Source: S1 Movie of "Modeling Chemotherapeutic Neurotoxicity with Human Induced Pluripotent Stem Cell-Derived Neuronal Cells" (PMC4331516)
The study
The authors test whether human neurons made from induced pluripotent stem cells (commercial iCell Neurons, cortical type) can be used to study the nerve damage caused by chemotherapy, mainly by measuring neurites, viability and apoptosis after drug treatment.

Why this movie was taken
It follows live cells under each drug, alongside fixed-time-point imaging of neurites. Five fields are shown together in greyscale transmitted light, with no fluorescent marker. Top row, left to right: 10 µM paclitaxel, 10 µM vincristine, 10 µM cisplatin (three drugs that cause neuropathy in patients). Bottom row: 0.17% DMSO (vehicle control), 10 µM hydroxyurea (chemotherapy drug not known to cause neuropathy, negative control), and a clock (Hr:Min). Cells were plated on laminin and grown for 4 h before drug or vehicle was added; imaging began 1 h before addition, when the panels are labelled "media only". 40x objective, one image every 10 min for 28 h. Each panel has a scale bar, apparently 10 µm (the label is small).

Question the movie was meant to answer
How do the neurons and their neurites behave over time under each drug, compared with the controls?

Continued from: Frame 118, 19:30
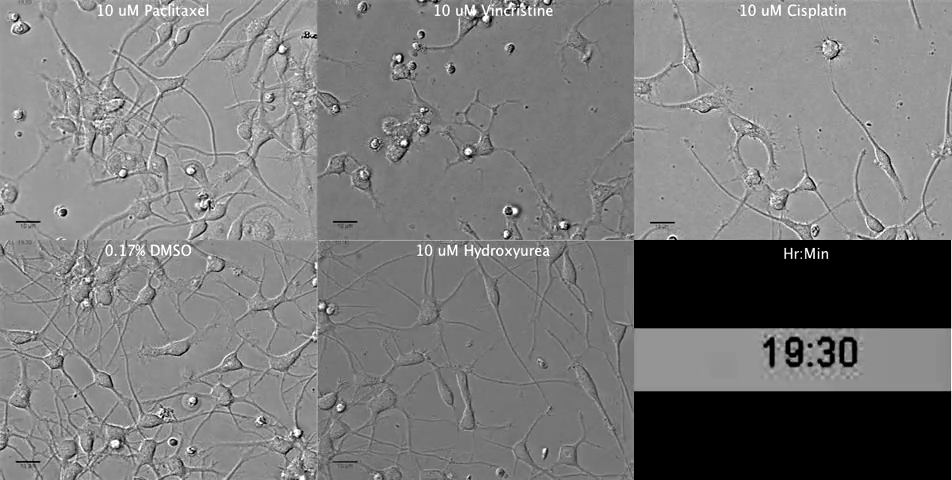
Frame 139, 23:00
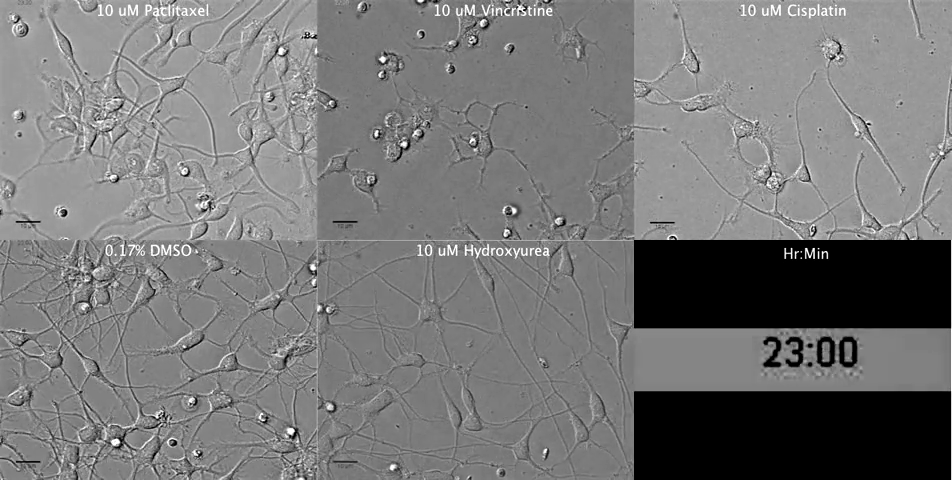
Cisplatin neurons still extend processes and move their somata. The small triangular neuron's upward neurite reaches full length by 20:20, draws back by about 21:10, and grows out again by 23:00, so at least some cells can still add membrane and microtubules and pull with a growth cone. The blunt-tipped neurite behaves the same way: it reaches the upper pair at 20:20 and again at 21:10, draws back roughly 30 µm or more by 22:20, and re-extends by 23:00. The long-neurite neuron climbs about 14 µm, mainly by 20:40, leaving a trailing process, while its tip firmly rejoins the upper cell. That link lasts, but it could come entirely from the neurite, so it does not prove the upper cell is healthy. Two rounded cells beneath the loop pack together by 21:20, probably through adhesion and contraction.

Vincristine's central cell keeps short arms, and thin, angular processes of up to about 25 µm link cells near the right edge, but no long, straight shafts return. Paclitaxel's main shafts stay nearly fixed, though the soma that left the clump sits spindle-shaped midway along its neurite and a fine side branch lengthens slowly. Hydroxyurea and DMSO neurons still shift somata within intact networks. In DMSO a broad, ragged cell apparently comes in from the right edge by 21:10 and spreads over a smooth neuron, so ragged margins are not specific to drug treatment.

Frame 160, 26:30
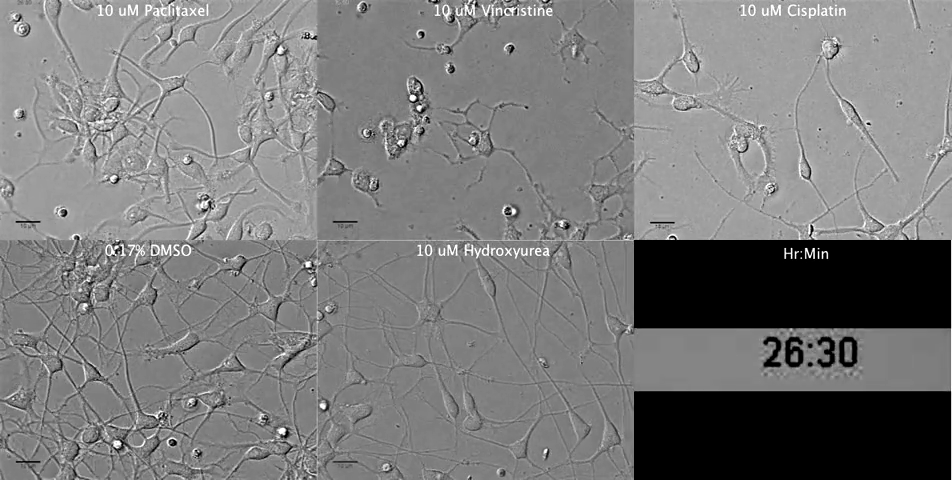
Cisplatin neurons still regrow and re-sort their contacts more than 20 hours after dosing. The small triangular neuron shortens its upward neurite around 24:40, narrows to a teardrop, and by 26:30 its regrown neurite meets the upper cell, so adhesion and growth-cone traction persist. The upper cell stays round, which still does not settle whether it is alive. Beneath the loop the packed pair separates by about 25:00. The upper partner moves up the loop, but the lower one changes sharply from 24:40: its core becomes small and dark-ringed inside a clear, swollen halo, and by 26:20 only the compact core is obvious. This looks like death, although similar haloed cells were present before treatment in the vincristine field, so the form is not specific to cisplatin.

Vincristine cells instead contract. The left-hand clump loses its spiky margin, and the compact, granular upper-left body jumps roughly 12 µm toward it around 26:10, probably reeled in by the thin thread that joined them beforehand. The central cell keeps its short arms.

One hydroxyurea soma near the right edge slides down about 15 µm, mostly by 24:40. The ragged DMSO cell still overlaps its smooth neighbour, and by 26:30 the two cannot be told apart. Paclitaxel's main shafts persist, but the soma that left the clump moves another 16 µm up its neurite, reaching the top of the field by 25:10, so stabilised microtubules do not stop all translocation.

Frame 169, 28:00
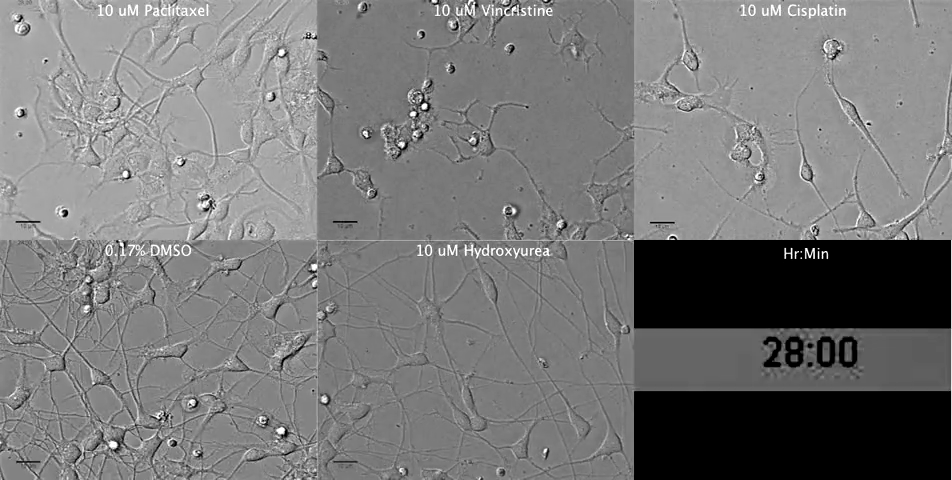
Cisplatin neurons are still testing and shifting contacts at the end of the movie. The teardrop neuron's upward neurite thins and by 27:40 its tip has slipped off the upper cell onto the neighbouring long neurite just below it. The long-neurite neuron's own link to the upper cell thins to a thread at 26:50 and is restored by 27:00, while its opposite, splayed growth cone pushes roughly 8 µm down, mostly by 27:00. Actin protrusion, adhesion and traction thus still work in these cells. The loop below contracts by 28:00, perhaps under actomyosin tension.

Vincristine's compact upper-left cell rounds further and the clump beside it turns more knobbly, consistent with dying cells. The rounded lower-left cell instead elongates by 27:00 and then spreads, so rounding there was not death, but no long, straight shafts return.

Paclitaxel's main shafts persist, yet the central branched soma shifts about 8 µm sideways after 27:10, strengthening the case that soma movement survives. DMSO and hydroxyurea networks remain intact with modest soma shifts.

Overall, vincristine dismantles long neurites, paclitaxel largely but not wholly freezes the field, and cisplatin affects cells unevenly; apoptosis itself cannot be scored without a marker.

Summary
Human iPSC-derived neurons rebuild processes on laminin: microtubules support neurite shafts, while actin-rich growth cones probe, adhere and pull. Before treatment (00:00–00:40), neurons extended neurites, moved their somata and made provisional contacts. Drug addition fell within a blank gap (00:50–01:30), so the earliest responses are unseen.

Between 02:30 and 02:40, several vincristine neurons abruptly lost long shafts while many somata stayed attached; one central neuron kept a long shaft past 05:30. The visible length of processes and cell edges fell by about 40% between 02:10 and 09:00 and did not recover. Short, angular arms and thin links of up to about 25 µm did form, and a left-hand clump later became compact and granular, probably dying. Paclitaxel neurons kept their main neurites nearly fixed from 02:00 to 28:00, although one soma slid out of a clump along its neurite (18:50–25:10) and a fine process grew slowly. Cisplatin neurons diverged from about 06:10: some withdrew processes or rounded, and one developed a clear halo around a condensed core after 24:40, while others extended neurites and migrated until the end. DMSO neurons built a visibly denser network, and hydroxyurea neurons kept long neurites and gliding somata. This fits non-replicating cells that need intact, dynamic microtubules but little nucleotide synthesis.

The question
The movie answers partly. Vincristine is clearest: the same central neuron has long, straight neurites at 00:40 and 02:00 but short, angular arms at 16:00 and 28:00, while DMSO and hydroxyurea neurons keep theirs. Paclitaxel leaves long neurites standing and suppresses remodelling: images ten hours apart stay more alike (correlation about 0.77) than in DMSO (0.59) or hydroxyurea (0.47), although clumps may contribute. Its field after the gap does not match 00:40, so early loss cannot be measured. Cisplatin gives a mixed response, with rounded cells beside growing neurons at 16:00 and 28:00, and its sparse field gains no dense network. Hydroxyurea resembles DMSO in motility and neurite survival. One field per condition, unequal density, repeated images and the gap at dosing limit comparisons. Faint stamps inside the hydroxyurea and apparently vincristine fields lag the shared clock by about 40 minutes after the gap, so the vincristine collapse may have come sooner than it seems. Apoptosis cannot be scored without a marker.

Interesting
First, vincristine neurons make and rearrange thin processes after losing long shafts: the central cell reaches a neighbour, lets go and reconnects (06:10–07:10), and its arms close a loop by 14:30. Actin protrusion may continue without normal microtubule support, as in zebrafish neurons that form protrusions of about 10 µm in nocodazole (PMC9638849), or drug-resistant microtubules may remain. The processes are clear; the mechanism is a guess. Live tubulin and actin probes, with ROCK or Arp2/3 inhibitors, could test it.

Second, somata slide along neurites and sometimes reverse: a hydroxyurea soma ran about 24 µm down its neurite at 12:00–12:30 and climbed back by 13:40, and a cisplatin soma reversed between 16:40 and 18:20. Paclitaxel did not abolish such sliding. This suggests competing pulls from opposite processes. I am confident of the movement, less so of its cause. Tracking nucleus and centrosome while inhibiting dynein or myosin II, or cutting one process by laser, would test it.

Third, shape is a poor guide to death. A cisplatin cell rounded at 08:20 had spread by 09:00, and a rounded vincristine cell elongated by 27:00, while the upper cisplatin cell was drawn out only when neighbours' neurites held it. Snapshots could therefore miscount death. I am fairly confident; live caspase and membrane-integrity reporters would test it.

